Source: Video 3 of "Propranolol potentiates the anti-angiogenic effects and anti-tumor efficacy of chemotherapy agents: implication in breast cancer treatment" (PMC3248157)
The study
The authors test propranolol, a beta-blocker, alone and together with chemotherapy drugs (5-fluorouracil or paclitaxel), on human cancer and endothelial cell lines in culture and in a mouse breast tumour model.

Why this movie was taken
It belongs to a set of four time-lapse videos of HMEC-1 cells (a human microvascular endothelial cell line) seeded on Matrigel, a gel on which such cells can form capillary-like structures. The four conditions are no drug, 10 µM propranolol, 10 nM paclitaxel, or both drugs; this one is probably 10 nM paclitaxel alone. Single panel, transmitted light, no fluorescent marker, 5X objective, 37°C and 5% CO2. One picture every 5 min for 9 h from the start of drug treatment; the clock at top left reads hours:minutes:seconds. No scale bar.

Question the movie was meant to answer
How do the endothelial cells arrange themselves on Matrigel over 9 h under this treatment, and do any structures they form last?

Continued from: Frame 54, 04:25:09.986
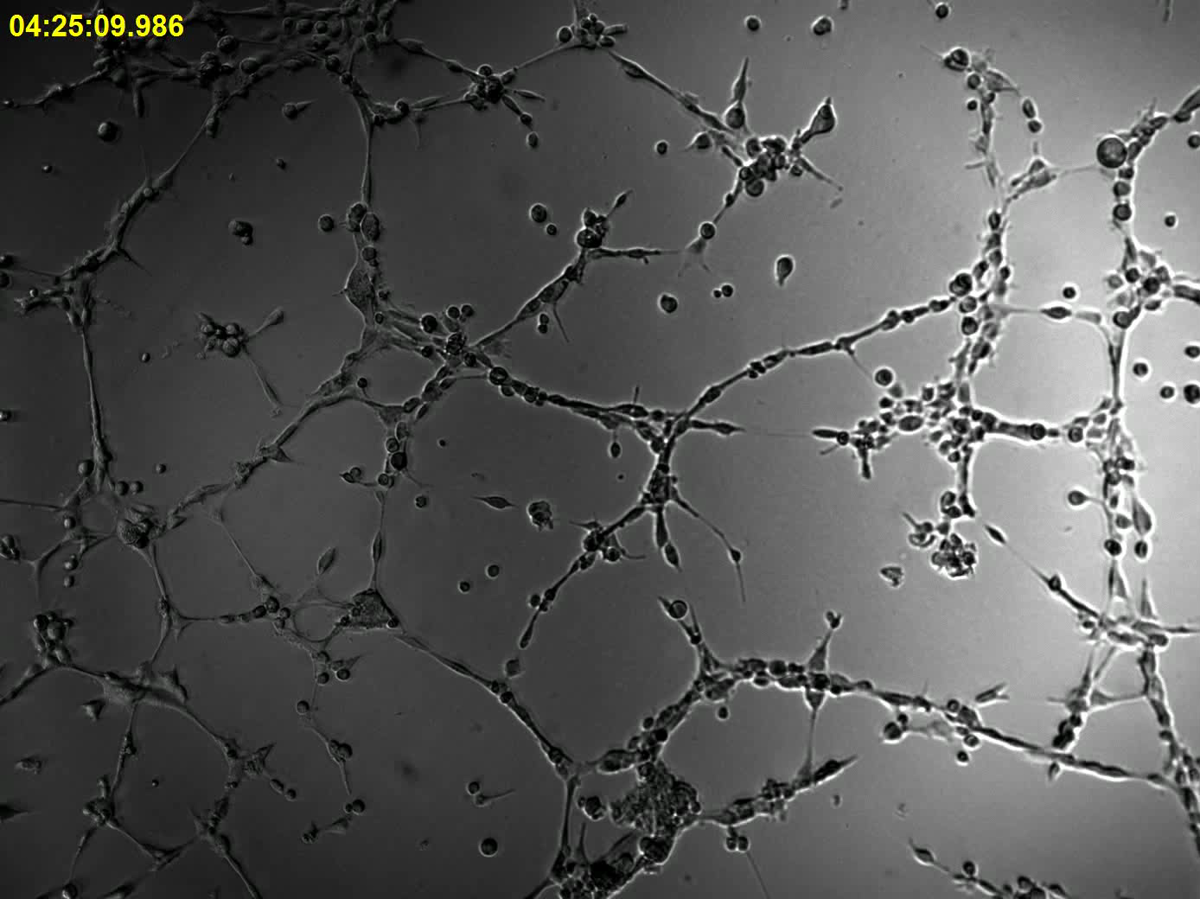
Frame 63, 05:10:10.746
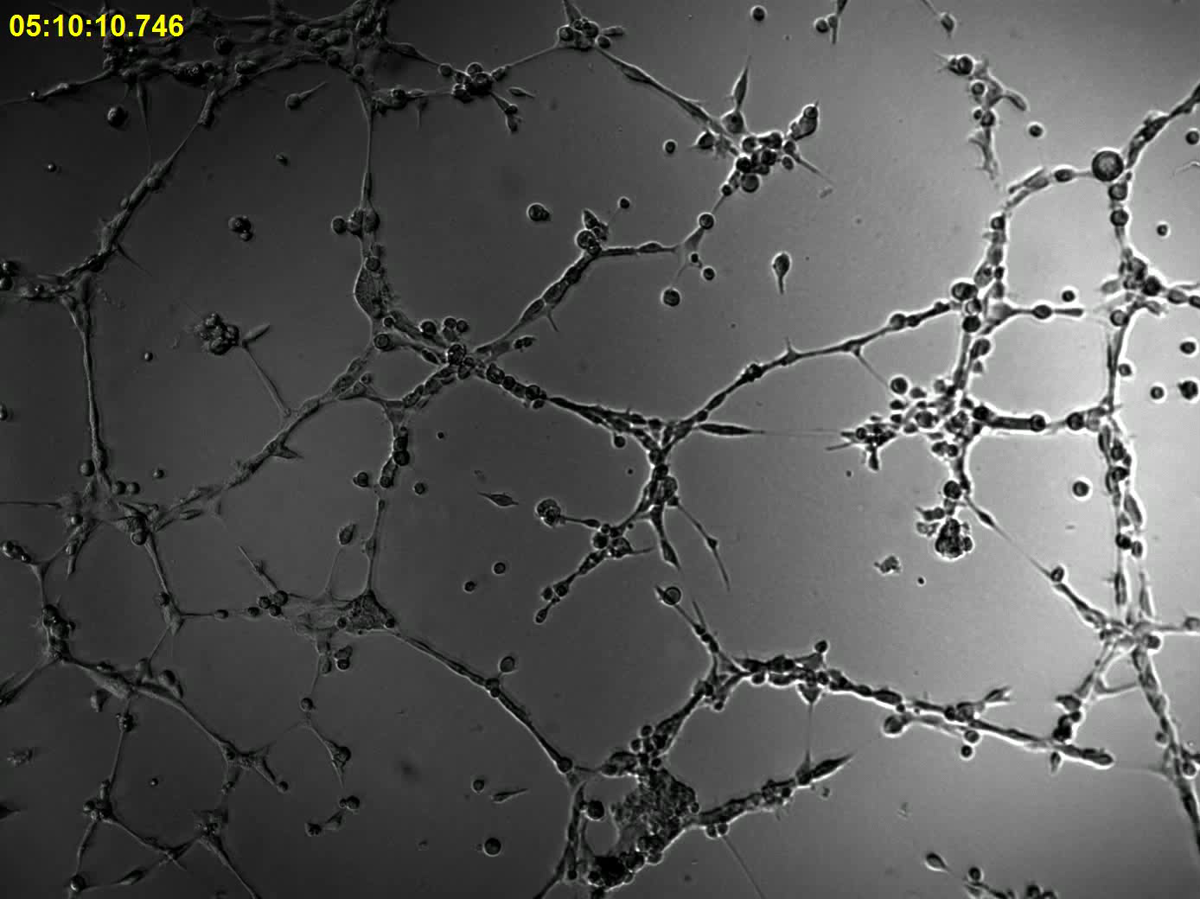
The HMEC-1 network is trading links almost one for one: its main cords hold while weaker bridges fail and cells make new contacts. At the upper right, the star-shaped cell's process becomes a smooth, curved cell-bearing cord by about 4:50. The arch above draws away from it and is left as a nearly isolated strand, joined by fine threads at most. This redistribution probably lets the stronger contact carry the tension. The bridge in the mesh below parts at its right end between 4:40 and 4:50, so gaining a cell did not make it durable. The lower-right cord's end cell also rounds up and draws back by 5:10, leaving a fine thread at a repeatedly weak attachment.

Elsewhere, a spindle-shaped cell joins the clump below the right-hand node and links it through a fine thread to the lower-right network. A previously separate clump joins the branch below the central junction, whose free tip retracts. The central junction's thin thread survives throughout, so thinning does not always mean imminent rupture. At 5 h 10 min this is still piecemeal loss, whatever the drug.

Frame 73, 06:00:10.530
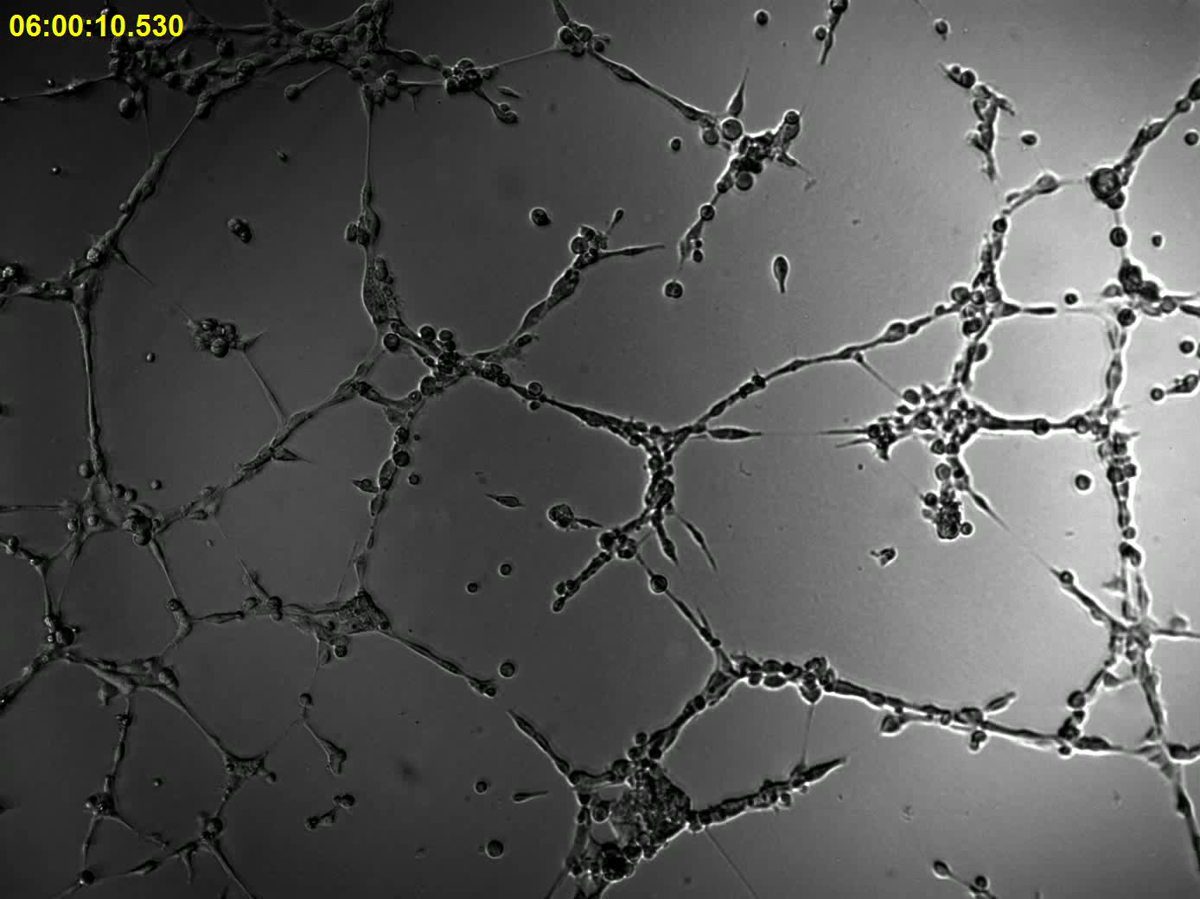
The HMEC-1 network is now losing long, load-bearing cords, although cells still make replacements. The cord running from the lower-left junction to the large bottom aggregate still looks continuous at 5:50 but is parted by 5:55, with tapered ends facing across a short gap. Such a quick split, beside a narrow waist between two cells, suggests that one cell-cell contact gave way under tension. In the upper centre, the strand between the central branch and its cluster, which cells had thickened earlier, parts by about 5:45; the cells either side draw back toward their anchors.

Repair is just as real. Below the central junction, cells restore the link to the lower arc that was lost around 3:50: by about 5:30 a thin process joins the branch to a rounded cell at the tip of the arc's spur, and it holds to 6:00. The branch's own free tip stays unattached, so the left side of that mesh remains open. The lower-right cord's cells spread back along its thread by 5:50, so weak contacts can cycle between thinning and renewal. The central thread persists, while the spindle cell's link to the lower-right network becomes fainter. At 6 h, this is redistribution with widening meshes, not collapse, and a paclitaxel effect remains unresolved.

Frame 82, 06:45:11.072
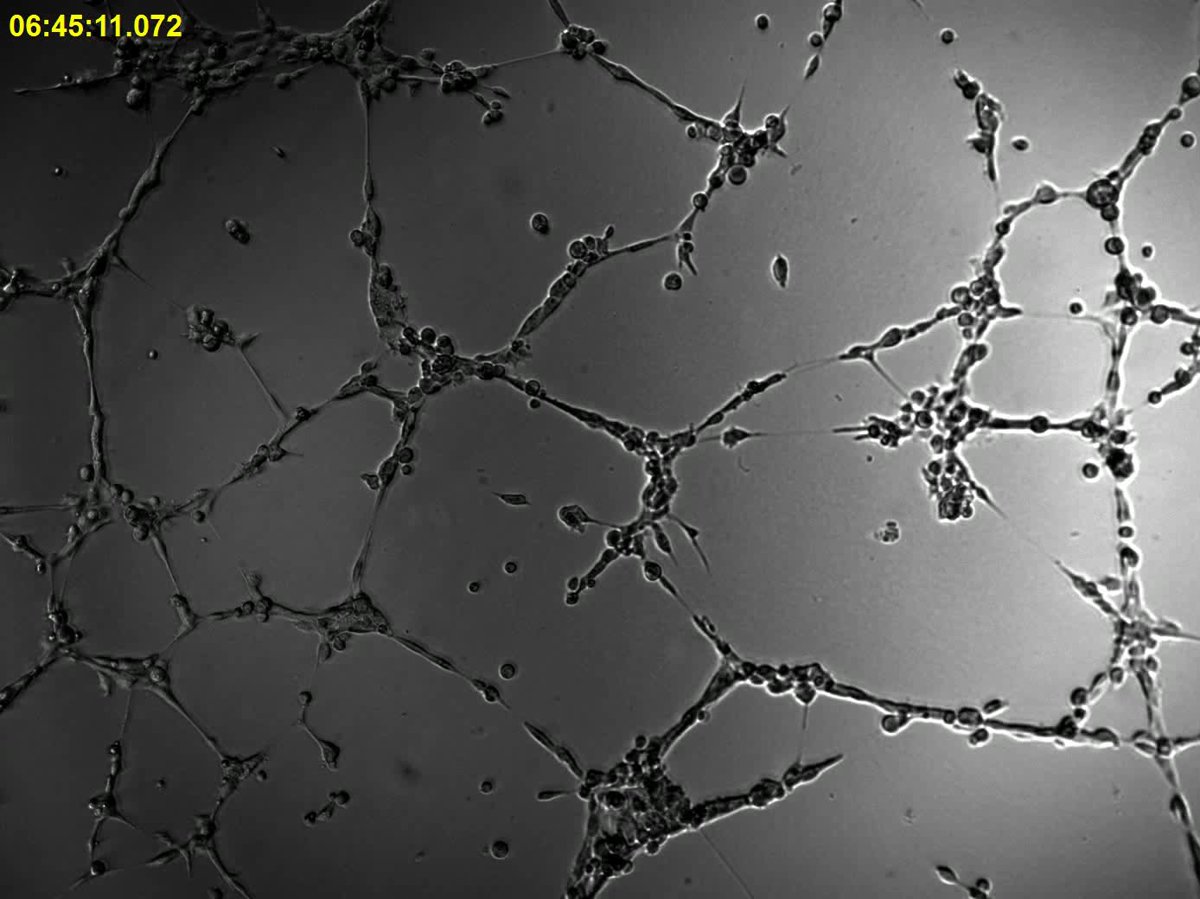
The HMEC-1 network repairs one break while tension opens another, leaving the connection between its centre and right side weaker. In the upper centre, the central branch and its cluster rejoin by about 6:20, across the gap that opened at about 5:45, so the cells there can still re-extend and adhere. The upper cord from the central junction to the right side is still continuous then, but from about 6:30 its cells draw apart until only a fine thread remains. With the thread below it already thin, the right side now depends more on the lower arc for a cell-lined route to the centre.

Contraction is also packing cells together: the chain hanging below the right-hand node shortens into a compact clump, and cells on the right-hand cord form a dense knot. As they gather, the cord just below the knot narrows to a short neck by 6:45, so compaction at one point may strip cells from the next. The spindle cell's thread persists.

One small ragged aggregate alone in the large mesh shifts between 6:30 and 6:35 and shows a more granular face. It may have rolled over or be breaking up; without a viability marker, this is not evidence of death. Most of the framework still stands.

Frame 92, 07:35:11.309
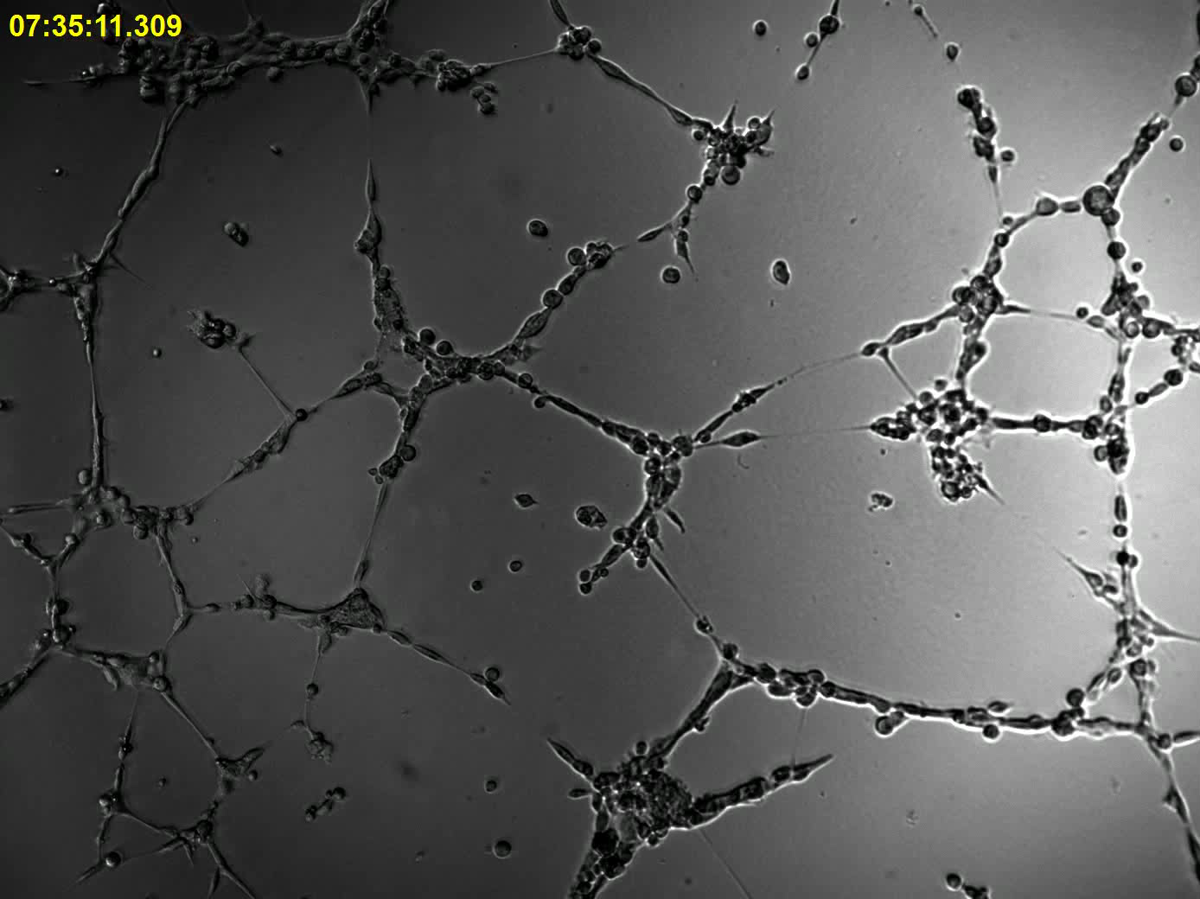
The HMEC-1 network is becoming a set of cell-rich anchors joined by fine threads, as cells draw back toward their nodes faster than they bridge the gaps. The link from the cluster below the central junction to the lower arc matters most: it was the best cell-lined route to the right side, and by 7:35 it has largely thinned to a bare thread. Below the dense knot, the neck of the right-hand cord has also lengthened and lost its cells, so the upper-right meshes are coming away from the lower-right network too. The cord from the upper-left aggregate to the left-hand junction thins over the second half of the interval, leaving a tapered cell below a barely visible strand. In the upper centre, the repaired link is again only a thread from about 7:15. Tension probably outpaces adhesion and recruitment.

The lower-left break widens as its ends pull back, with at most faint threads between them. The spindle cell's thread fades and may have parted. The central threads still hold, and one across the upper-right mesh looks straighter and more distinct, so some contacts still bear load. Ageing remains as plausible as paclitaxel.

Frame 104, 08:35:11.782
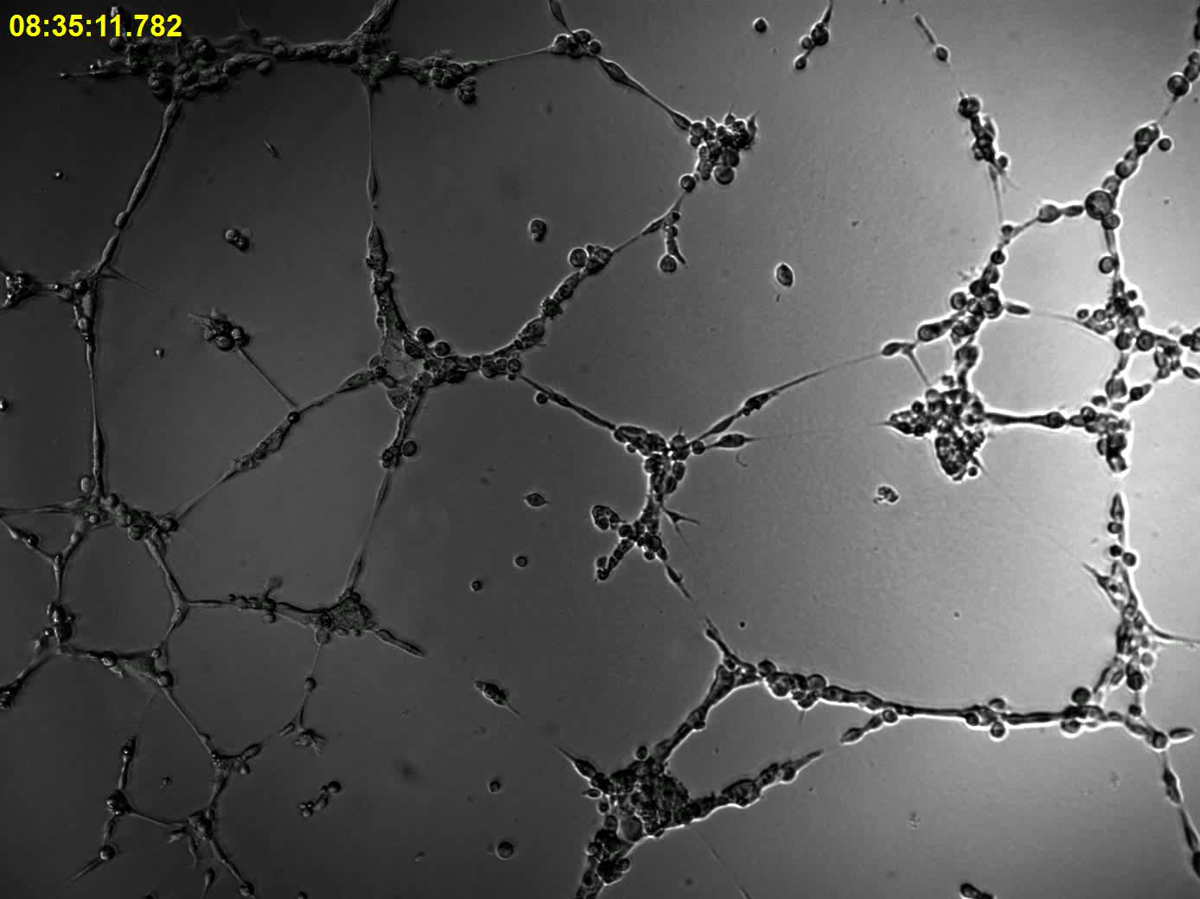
The HMEC-1 network is slowing its large-scale rearrangement, but weak links keep failing while some cells attempt repair. At the widening lower-left break, the cord's end cells are joined to it only by a thread at about 8:05 and are cut off by 8:15; they keep a fine process pointing toward the bottom aggregate, so they may yet rebuild the link or change anchors. Cells on the lower arc extend toward the aggregate's right spur, and by 8:35 the two nearly touch, so directed protrusion persists.

The right-hand cord opens at its neck below the dense knot: a tapered cell still points up to the knot at 8:05–8:10, but a clear gap separates them by 8:25. Below the central junction, a spindle cell lies on the thinned link, yet the strand beyond it fades to a gap or barely visible thread by 8:25–8:35.

Other threads prove durable. The upper-left strand still holds, and the upper thread to the right side looks straighter, with a drawn-out cell along it; the lower one is barely visible. Contraction keeps compacting the right-hand node's hanging clump, whose pointed process shortens. The upper-right meshes survive but have lost their cell-lined routes to both the centre and the lower right.

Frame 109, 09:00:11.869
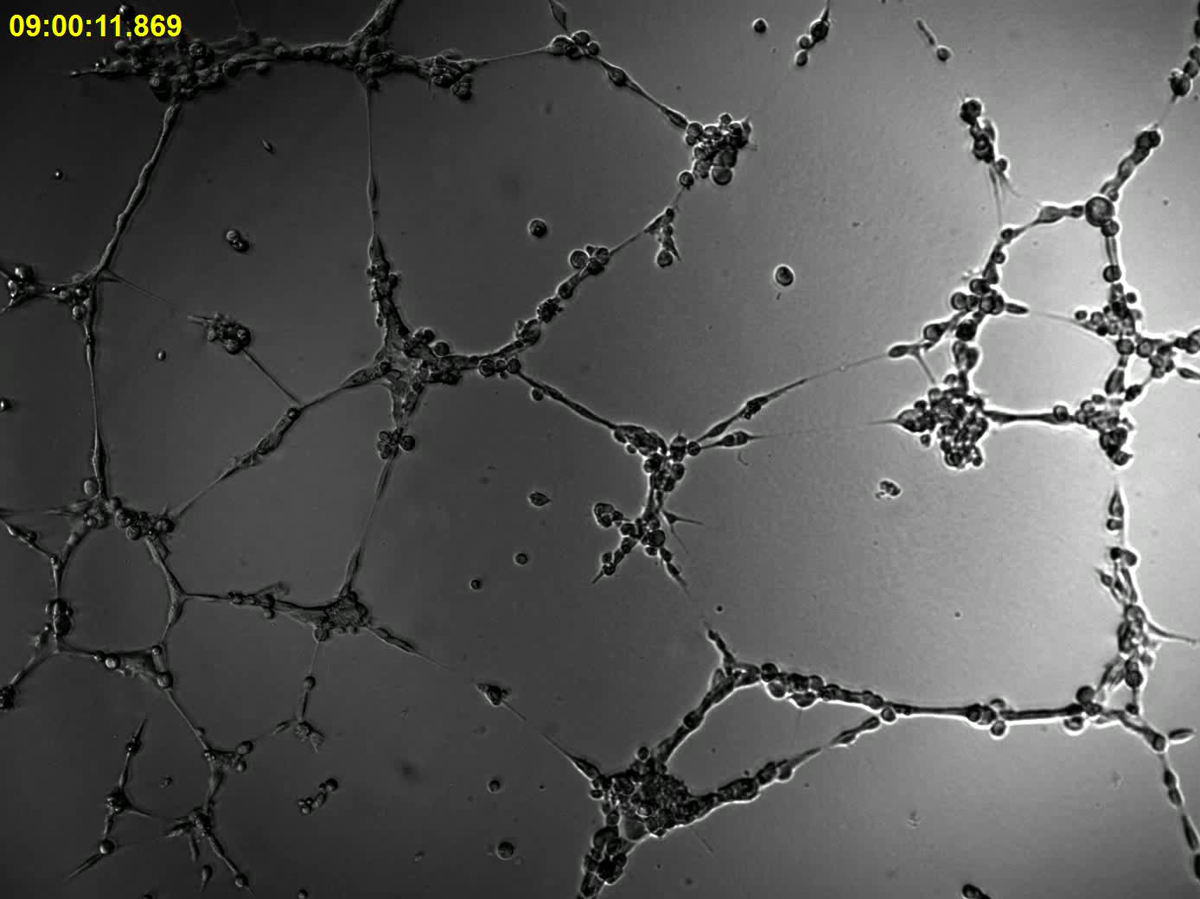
The HMEC-1 cells end the 9 h still making links, but the network has broken into separate cell-lined pieces. The lower arc and the bottom aggregate's right spur meet by about 8:50 and form a continuous cord by 9:00, closing a mesh. At the lower-left break, fine threads run from the stranded cells toward both the cord's end and the aggregate, so they could become a stepping stone, although they now look compact and ragged. Protrusion and adhesion evidently still work in places.

Elsewhere the losses stand. The right-hand cord stays open below its dense knot, and the gap widens slightly. Below the central junction, only a very faint strand leads to the lower arc. The drawn-out cell on the upper thread to the right side shortens a little from about 8:50, though the thread holds.

Overall, the cells formed a field-wide network within about two hours, then contraction left fewer, larger meshes around dense, rounded nodes. At 9:00 only about 2–4 meshes remain enclosed and the largest joined piece holds about a quarter to a half of the cell-covered area. The probably untreated field also coarsens, but keeps 11–13 meshes in a network holding about 96% of that area. If this is paclitaxel, it permits assembly but probably weakens it; one field per condition cannot prove that.

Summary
HMEC-1 cells build this network by adhering to Matrigel, extending processes and pulling on their contacts. Integrin adhesion, actin protrusion and actomyosin tension are the probable drivers, known from other work (PMC6834294 for tension), but no marker reports them here. At 0:00 the cells are round and scattered. By 0:25 many carry spikes and join neighbours; by 1:00 they stretch into cords, and by 1:40–2:20 a network spans most of the field. Until about 3:40, cells gain links while tension straightens cords and zips neighbouring strands together. From about 3:45, some cords thin to threads as cells draw back toward dense nodes; others part abruptly, including the lower-left cord between 5:50 and 5:55. Repair continues throughout, and a new cord closes a lower mesh by 9:00, but the right-hand cord opens by about 8:25. The result is a few large meshes around compact, rounded nodes, in separate cell-lined pieces joined by fine threads at most. Tension probably outpaces adhesion and recruitment.

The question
The cells arrange themselves into a field-wide network within about two hours, but much of it does not last as cell-lined cords. Enclosed meshes peak at about 12–16 and fall to 2–4 by 9:00, when the largest joined piece holds only about a quarter to a half of the cell-covered area. The 2:20, 4:25, 6:45, 8:35 and 9:00 frames show this sequence. The companion movies, assigned by file order, give a scale. With similar starting cell cover, the probably untreated field peaks at 37–39 meshes and keeps 11–13, about 96% of its cell area in one network; the propranolol field keeps about 23, similarly joined; the field with both drugs closes the fewest, about 7–11 at its peak and none or one at the end. The untreated field also loses meshes and opens large bare areas, so coarsening itself is normal ageing; fewer meshes formed, broken continuity and more unrecruited round cells distinguish this one. If this is 10 nM paclitaxel, it permits assembly but probably reduces and weakens it, in line with reports that paclitaxel limits tube formation (PMC3682088). One field per condition and inferred drug labels mean replicates are needed.

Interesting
1. Fine threads outlast nearby cords: the one between the central junction and right-hand node spans its gap from about 3:45 to 9:00, though faintly. It could be a cell process, retraction fibre or matrix strand. Persistence is fairly certain, its nature unknown. Membrane, actin, tubulin and laminin imaging, with laser cutting, would tell.

2. Some isolated cells stay almost in place inside meshes from 1:40 to 9:00, and one changes from round to spindle-shaped and back. Recruitment may require early contact rather than long-range guidance, or these cells may be poorly motile. Confidence in the behaviour is moderate; single-cell tracking with varied seeding density and gel-bead tracking would test this.

3. Ragged aggregates present at 0:00 become nodes; one near the right is drawn into the hanging clump. They may act as passive anchors or contain living, contractile cells. Confidence in their incorporation is moderate, in their role low. Viability dyes, filtered suspensions and added inert beads would separate these.

